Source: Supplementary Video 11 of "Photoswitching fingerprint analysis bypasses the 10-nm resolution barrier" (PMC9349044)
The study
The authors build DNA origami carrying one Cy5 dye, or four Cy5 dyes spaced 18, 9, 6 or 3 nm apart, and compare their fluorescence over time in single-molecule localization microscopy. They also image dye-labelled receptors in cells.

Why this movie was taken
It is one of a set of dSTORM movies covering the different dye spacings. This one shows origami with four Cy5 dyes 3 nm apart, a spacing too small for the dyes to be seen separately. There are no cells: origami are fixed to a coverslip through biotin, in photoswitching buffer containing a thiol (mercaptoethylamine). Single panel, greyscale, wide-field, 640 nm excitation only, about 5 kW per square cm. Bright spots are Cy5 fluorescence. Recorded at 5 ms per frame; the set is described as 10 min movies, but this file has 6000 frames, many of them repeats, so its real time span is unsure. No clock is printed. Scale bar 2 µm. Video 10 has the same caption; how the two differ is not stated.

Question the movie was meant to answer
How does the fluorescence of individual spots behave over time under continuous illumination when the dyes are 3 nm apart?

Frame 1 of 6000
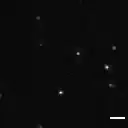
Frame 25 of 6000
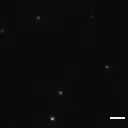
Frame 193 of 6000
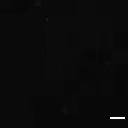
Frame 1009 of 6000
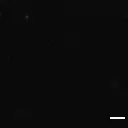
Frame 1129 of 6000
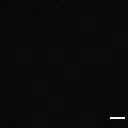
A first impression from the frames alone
Emission is front-loaded: a strong early burst collapses into sparse blinking within about 200 frames. Seen: about nine origami emit at frame 1, six at frame 25, two clear ones at frame 58, and one or none from about 116 to 193. My sampled counts put about 60% of clear detections in the first 500 of 6000 frames. The other 3 nm movie gives about half, 6 nm about 23%, and 9 nm, 18 nm and single dyes about 10%. Established: Cy5 in thiol buffer shelves reversibly and bleaches; Cy5 dyes 3 nm apart are within Förster range. Inference: close dyes probably transfer energy to dark neighbours, occasionally revive them, and so use up their emission early. The shape of the emission time course could report sub-10 nm spacing although the dyes cannot be resolved. Alternatives are contact quenching or direct dye-dye photochemistry, and differences in illumination before recording began.

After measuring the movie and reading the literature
Dyes packed 3 nm apart burn out early
In both movies of four Cy5 dyes 3 nm apart, about half of all detected flashes come in the first twelfth of the movie, while single or widely spaced dyes flash almost evenly throughout; the source paper already plots and explains this.

The observation is real, but it is the source paper's own result.

Nine origami emit in the first frame of the 3 nm movie, four by frame 31, at most three from 51 to 191, and none or one for the next hundred frames. Of all detections, 47% fall in the first 500 of 6000 frames, or 62% if only bright spots count. The second 3 nm movie gives 50-51%, 6 nm 19-22%, and 9 nm, 18 nm and single dyes 9-11%, against 8% for a constant rate. Heavy compression hides dim late spots in the main movie, but the other 3 nm movie has no repeated frames and agrees.

The effect belongs to the population, not to every origami. At 3 nm, 27 of 50 sites with at least three detections put half or more of them in the first 500 frames, against 14 of 115 at 6 nm and 2 of 76 for single dyes. Only 11 of 50 reach 80% by then, and 20 of 74 sites first appear later. Not all origami emit at the start, as the reader's location implied.

The cause cannot be tested here: there is no lifetime signal and no record of earlier exposure. The paper's explanation is that a bright dye revives dark neighbours, which spend their cycles and bleach sooner. Its lifetimes, off-times and power dependence support interaction between close dyes. Two of its results limit the revival step: three of three traces in trolox buffer, without thiol switching, also burst early, and with oxygen scavenger the 3 nm curve is less front-loaded than 6 nm. Antibunching rises at close spacing, yet the Methods call two independent simultaneous emitters negligible.

Unequal exposure before recording remains the main rival. With the first 500 frames discarded, only the second 3 nm movie clearly still declines; 6 nm overlaps the controls and the main movie has too few spots. Independent dyes that start on together explain it poorly, since 9 and 18 nm origami carry four dyes too and are nearly flat.

Nothing is left as new. The paper describes the flicker in these videos, plots the cumulative curves in Fig. 1g and the 80% times in Fig. 1h and Extended Data Fig. 3, shows single 3 nm bursts in Supplementary Fig. 8, and does the lifetime test the reader proposed. Reading spacing from kinetics is its main claim. A later model, PMC13197066, analyses the same curve.

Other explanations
1. Unequal light exposure before recording (about 8% as main cause, likely a modifier). For: exposure before recording is not stated in the Methods read; the order of 3 and 6 nm reverses in Supplementary Fig. 3b; 9 nm also has a small initial excess (14 spots falling to about 5). Against: two 3 nm movies agree and Fig. 1g pools 3-5 experiments. Partial test, discarding the first 500 frames and taking the share before frame 3250: Video 10 0.67 (CI 0.56-0.76), 6 nm 0.59 (0.54-0.66), 9 nm 0.54 (0.51-0.57), 18 nm 0.57 (0.50-0.65), single dye 0.52 (0.45-0.59), Video 11 0.60 (0.37-0.81). Only Video 10 clearly stands out from a flat rate and, narrowly, from the controls; 6 nm overlaps them and Video 11 is uninformative.
2. Initial switching-off of four independent dyes (about 5%). For: all multi-dye movies should start this way. Against: 9 and 18 nm carry four dyes yet are nearly flat.
3. Transfer to cis or triplet states, annihilation, or contact photochemistry without revival (about 20%, within the 85% above). For: trolox traces and a 600 ps lifetime component in trolox. Against contact alone: 6 nm shows the effect too.
4. Display scaling or compression (under 2%). Against: checks.

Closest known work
PMC9349044 (source, opened): same movies, observation, mechanism and use. Nothing material is left as new.
PMC13197066 (opened, passages): models the 'early, steep increase' in cumulative localizations with transfer to off-states and notes that the very beginning may be lost during acquisition. Simulation, not a new movie.
PMC7910429 (opened, passages): ATTO647N pairs at 3 and 6 nm on origami, annihilation 1.72 and 0.06 per ns; supports distance-dependent interaction, in photostabilising buffer and without an emission time course.

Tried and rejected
Whole-field intensity: rejected, the compressed background jumps between frames. Lowest threshold for 18 nm and single dye: rejected, it counts noise (21,162 and 9,498 detections). Site counts for these at threshold 10 are inflated (638 and 315), so they were redone at threshold 20 (184 and 123). Median per-site 80% time as support for the published first-minute peak: it did not support it, perhaps because sampling is sparse and sites with fewer than 3 detections are dropped. Real time: 120,000 recorded images against 6000 file frames suggests 0.1 s per file frame; inferred.

